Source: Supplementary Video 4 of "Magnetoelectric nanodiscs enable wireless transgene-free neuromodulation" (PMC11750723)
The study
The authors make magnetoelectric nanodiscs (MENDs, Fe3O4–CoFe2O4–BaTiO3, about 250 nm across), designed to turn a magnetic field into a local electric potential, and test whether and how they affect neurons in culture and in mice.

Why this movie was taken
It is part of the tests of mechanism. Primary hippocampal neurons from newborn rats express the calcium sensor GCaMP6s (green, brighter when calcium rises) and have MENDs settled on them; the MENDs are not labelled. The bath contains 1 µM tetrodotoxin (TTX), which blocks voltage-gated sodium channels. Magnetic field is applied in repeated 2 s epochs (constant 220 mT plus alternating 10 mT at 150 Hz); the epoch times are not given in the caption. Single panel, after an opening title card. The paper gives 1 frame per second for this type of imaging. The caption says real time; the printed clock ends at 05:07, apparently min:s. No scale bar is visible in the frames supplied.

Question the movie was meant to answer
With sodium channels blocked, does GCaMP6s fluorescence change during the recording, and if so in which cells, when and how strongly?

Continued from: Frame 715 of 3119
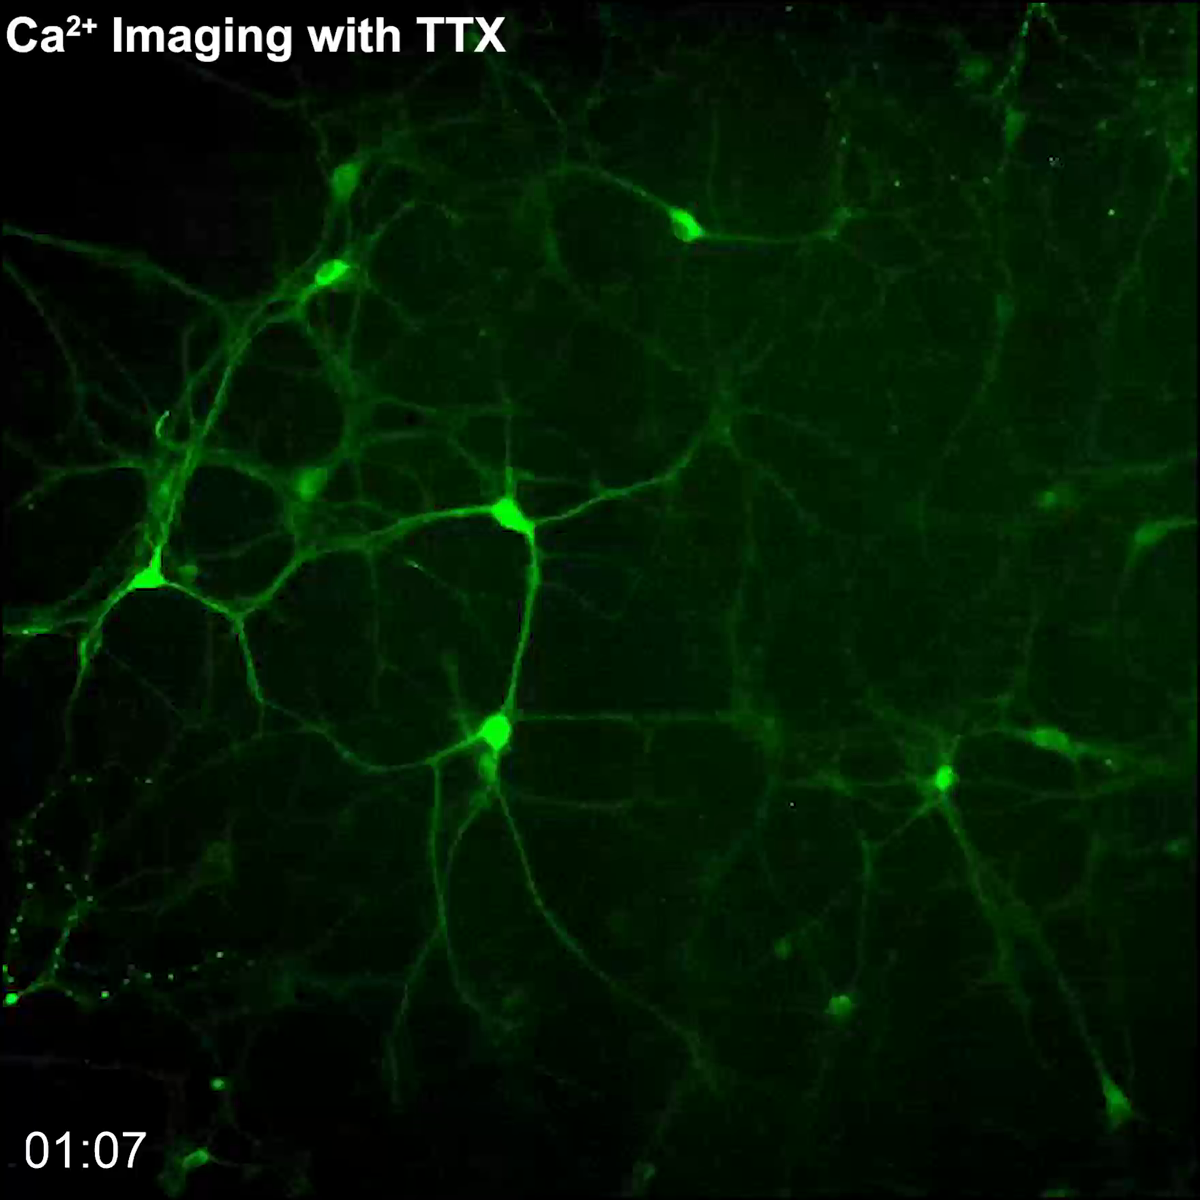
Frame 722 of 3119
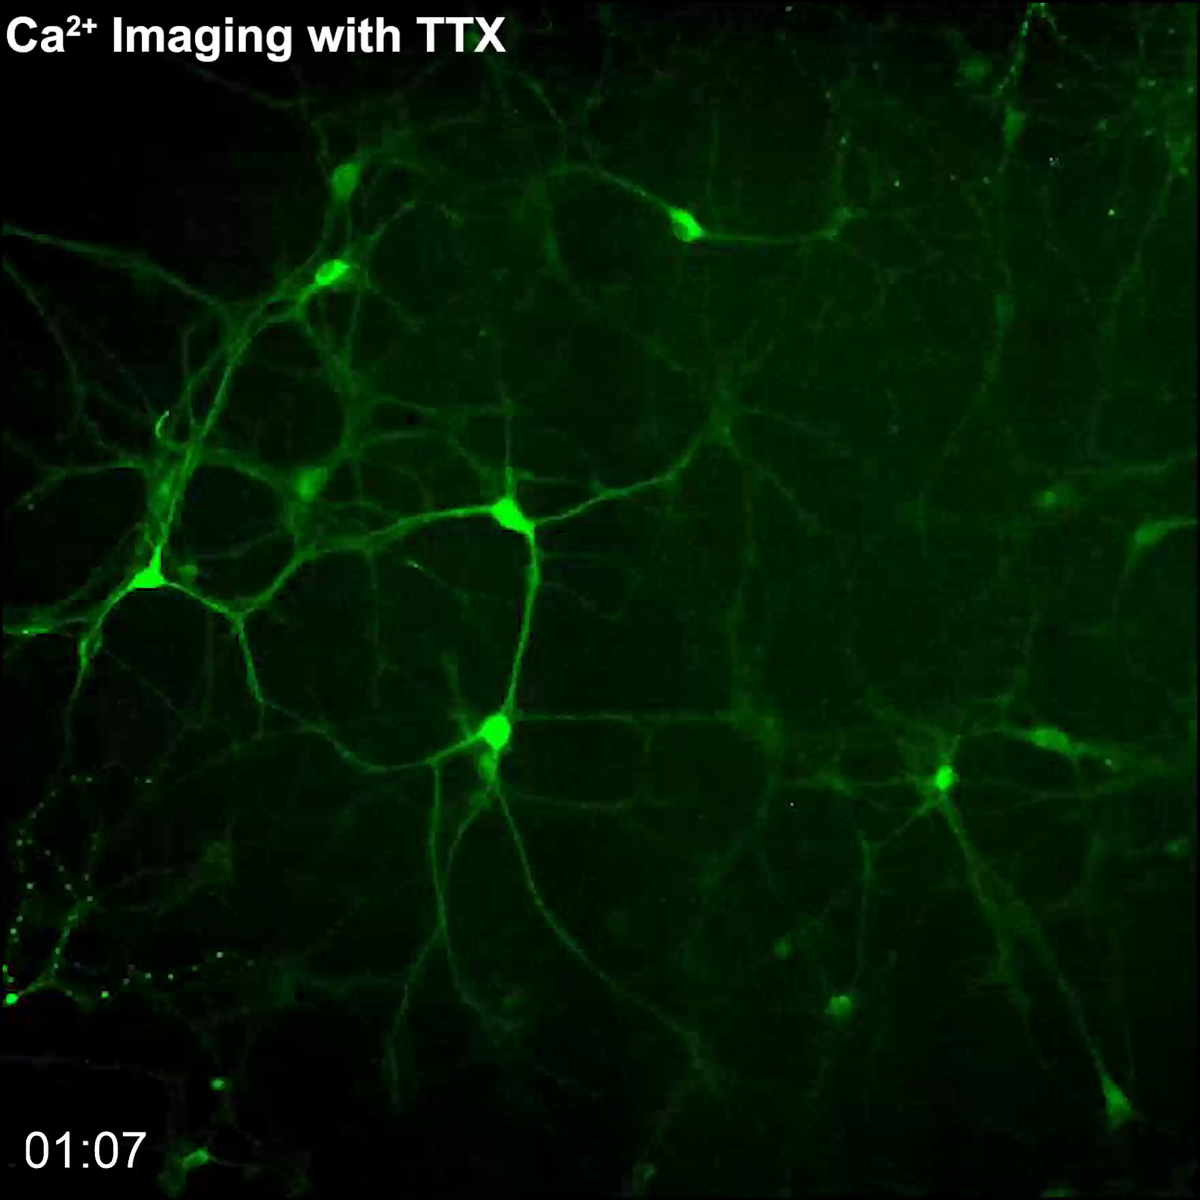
The neurons stay at rest: no soma, dendrite or fine neurite changes its GCaMP6s signal. The clock still reads 01:07, so this is probably the same one-per-second calcium image shown again rather than a new measurement, and it adds no independent evidence about how long the quiet lasts. The short stretch of neurite below the upper central neuron keeps only a small bright end, with no sign that its local signal is spreading into neighbouring processes. No field label is present, so the low, steady calcium in the dendrites can serve as the baseline for the next marked epoch, but it says nothing yet about whether MENDs act on these cells.

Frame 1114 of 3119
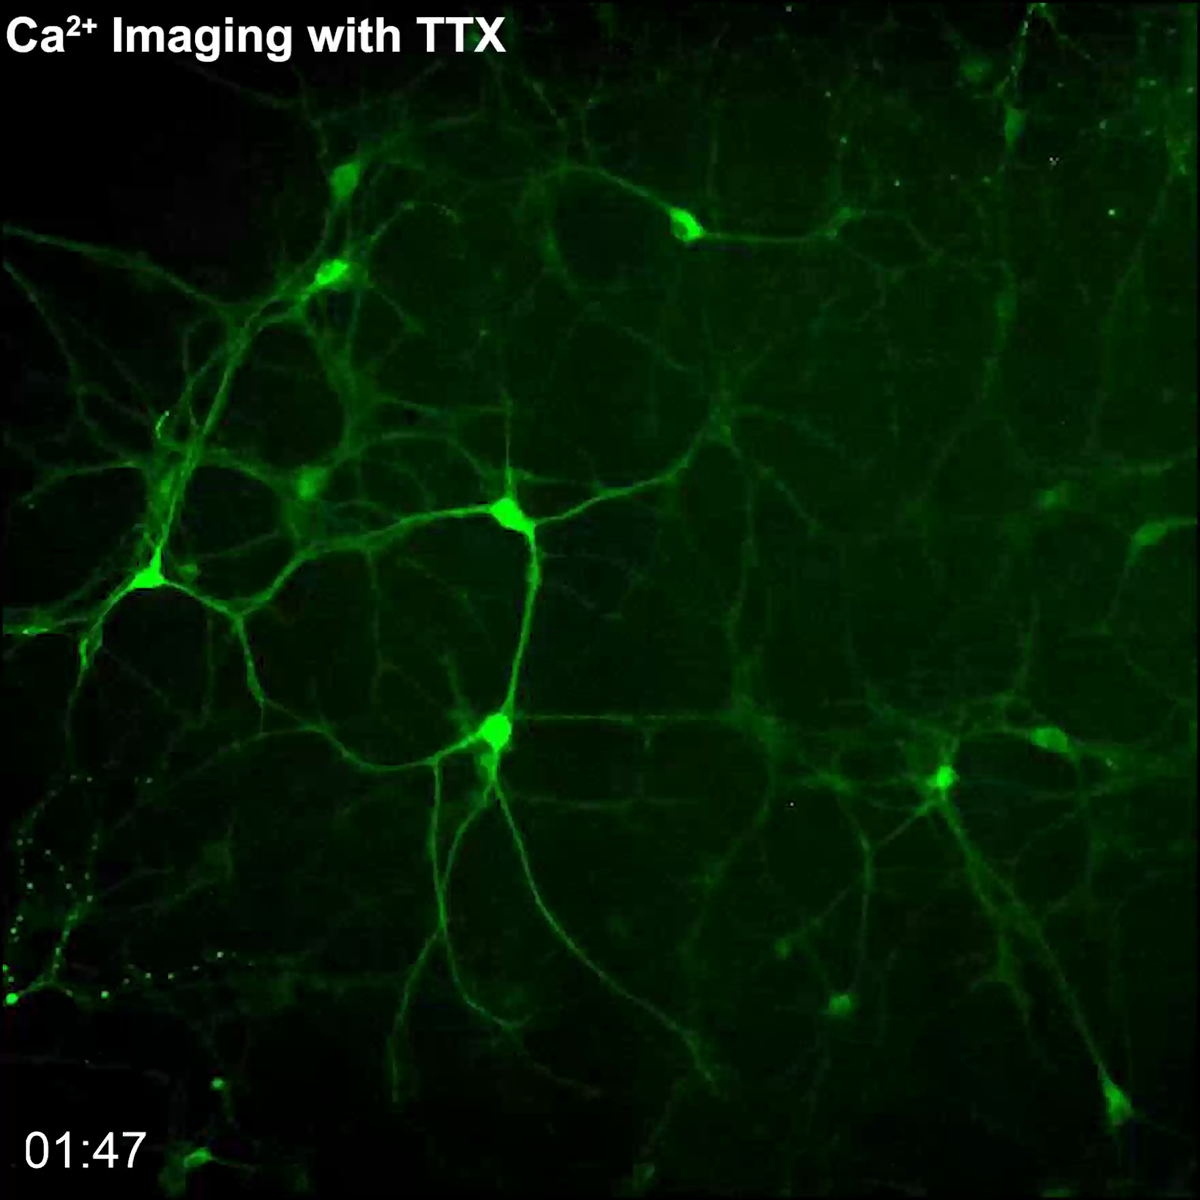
The neurons raise calcium together in a series of brief events, none with a field label. Shared GCaMP6s transients come at about 01:08, 01:19–01:22, 01:30 and 01:36, and another begins at 01:47. The first doubles the signal in the long central dendrites and in the lower-right soma, with the upper-left somata rising at the same moment; the later ones are smaller, about 35–80% in those dendrites. Each rises within an image or two and fades in the dendrites within about three seconds, as expected for a short calcium load cleared by pumps and exchangers. The beaded processes stay unchanged.

Events of this kind, shared by distant cells in TTX without a marked field, are best explained by spontaneous network activity: residual spiking through an incomplete block, or transmission that does not need sodium spikes. They set the level against which any field response must stand out.

The short neurite below the upper central neuron shows its bright end again around 01:34 and loses it by 01:47, out of step with the shared events. Its fixed place suggests repeated local calcium signals, or a process moving in and out of focus.

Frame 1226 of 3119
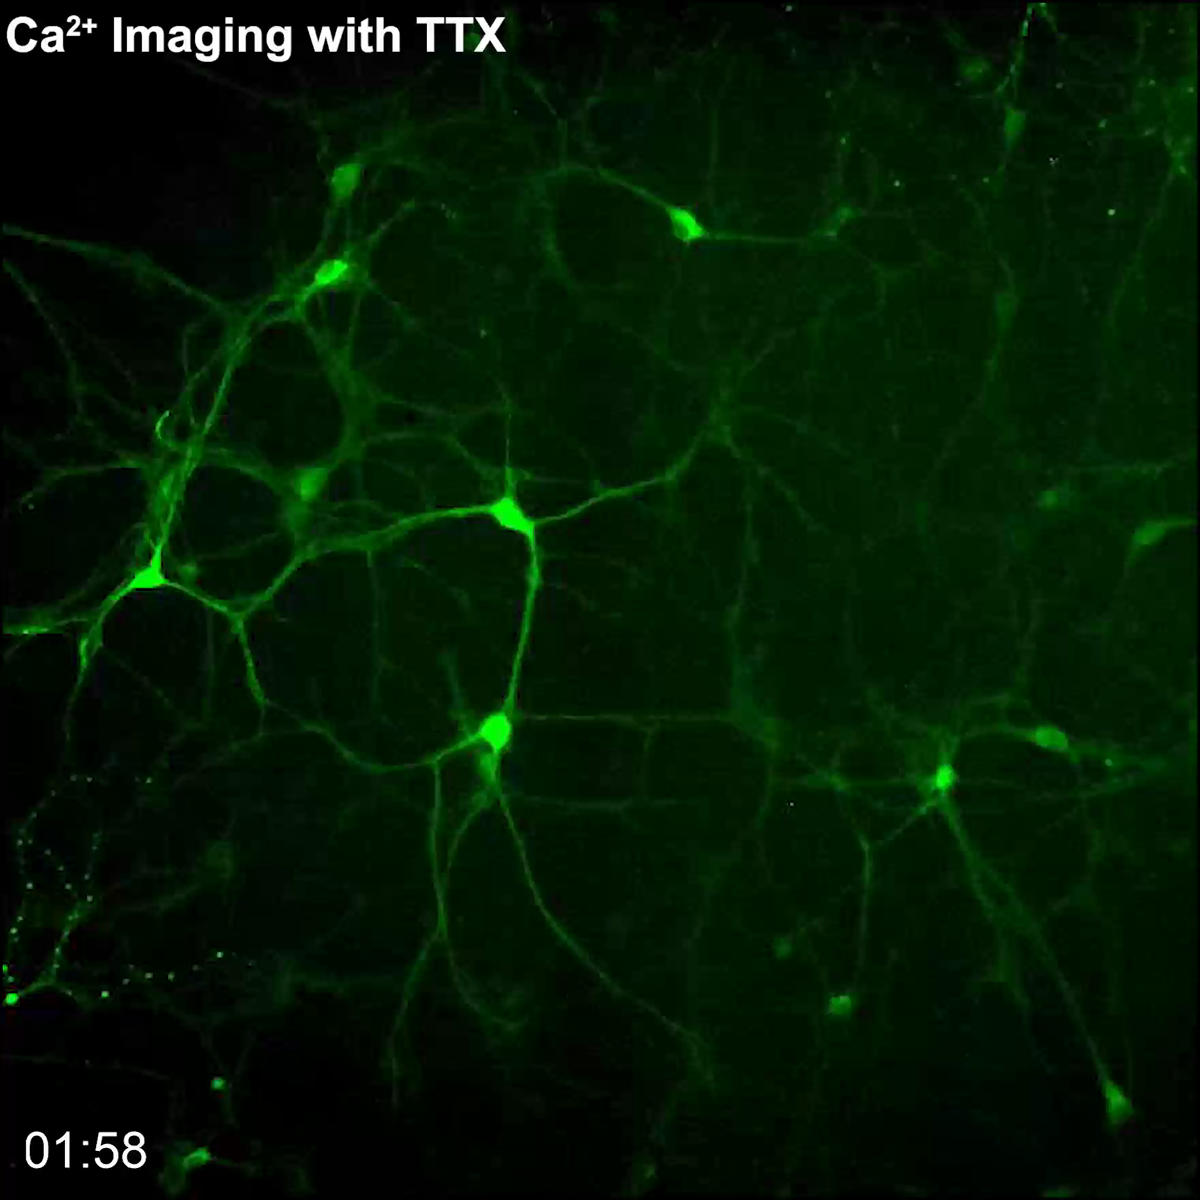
The neurons finish one more small shared rise and then rest. The event that began at 01:47 peaks at about 01:48, adding roughly a third to GCaMP6s in the long central dendrites and a little more in the lower-right soma, and the dendrites are back near baseline by about 01:51. That is the same three-second clearance by pumps and exchangers seen after the earlier transients. Both central somata stay close to saturation, so they show little of it.

From 01:51 to 01:58 no soma or dendrite rises and no field label appears. The pause is what TTX alone would predict, but it is only seven seconds long, and pauses of this length have separated the recent spontaneous events. It gives a clean baseline for the next marked epoch and does not test the MENDs.

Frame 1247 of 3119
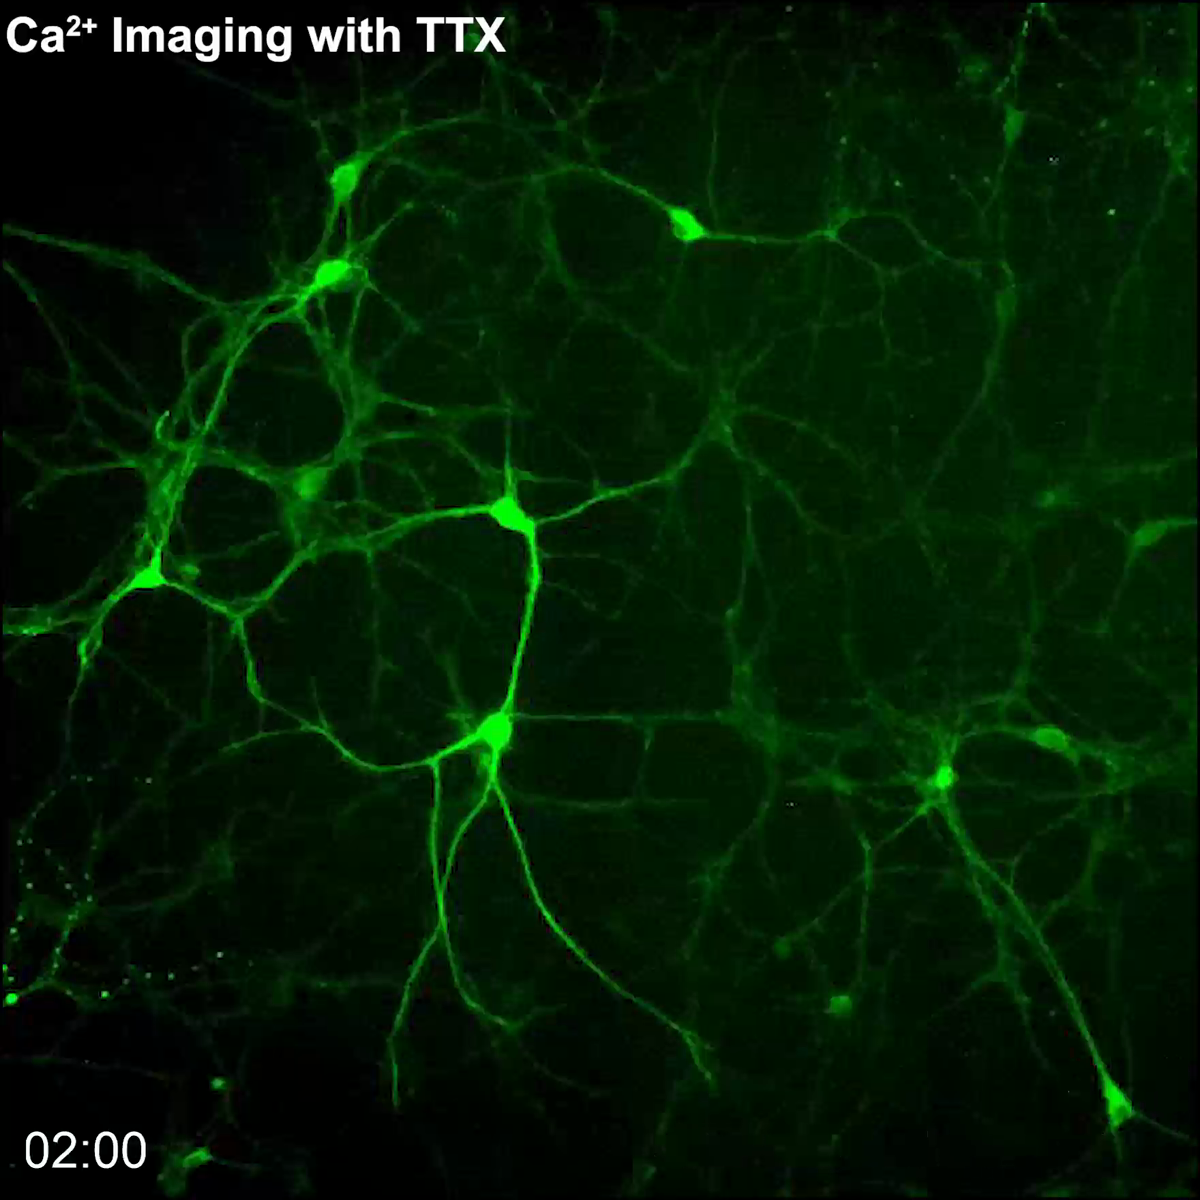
The neurons raise calcium together during a marked field epoch, closer in time than after 00:30. GCaMP6s is still at baseline when the field label appears at 01:58. It brightens along the central pair's dendrites by 01:59, and by 02:00 it has doubled there and in the lower-right neuron and risen by about two thirds in an upper-left soma, with fine neurites brighter across the culture. With TTX blocking axonal spikes, near-simultaneous onset in distant cells suggests a shared trigger. MENDs might depolarise many membranes locally and open calcium channels that TTX spares, though the channels are not identified here.

The beaded processes keep their brightness and sharpness, so a focus shift caused by the magnet is unlikely. Coincidence is the stronger rival: the response is about the size of the unmarked event at 01:08, smaller than those at 00:10 and 00:49, and reaches the same cells. It does exceed all the events of the last forty seconds. Repetition with later epochs is what could separate a field response from spontaneous activity.

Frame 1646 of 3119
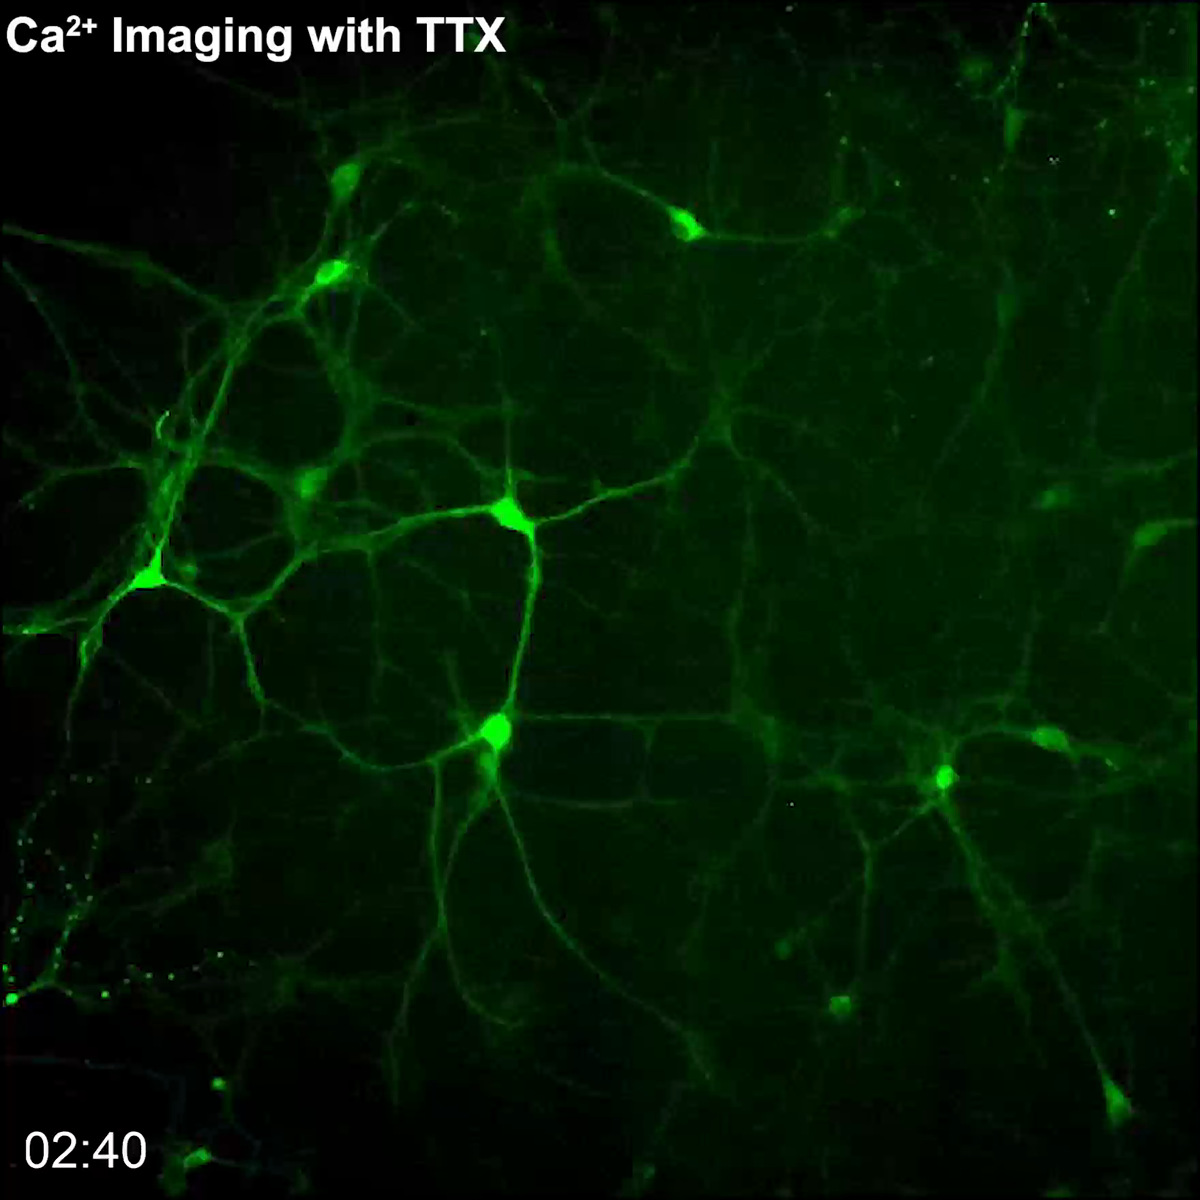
The neurons clear the calcium gained during the field epoch, then resume small shared rises without a field label. By 02:04, GCaMP6s is back near baseline in the long dendrites below the central pair, and by about 02:07 in the somata. A fall this fast fits brief entry that stops near the end of a 2 s epoch, with pumps and exchangers then emptying the cytosol.

The central dendrites, the lower-right neuron and the upper-left somata then brighten together at about 02:08–02:09, weakly at 02:13, and twice at 02:23–02:25, by about 50–75% in the dendrites for the larger ones. The response at the field epoch is therefore larger than its neighbours, but of the same brief, shared kind. The beaded processes stay steady.

The rounded cell near the lower-right dendrites behaves differently: it brightens alone from about 02:26, by about a third, and fades over eight seconds. Such slow, independent transients occur in TTX in neurons and astrocytes of striatal slices, mainly from store release (PMC3893197), so this may be glia or a neuron on its own rhythm.

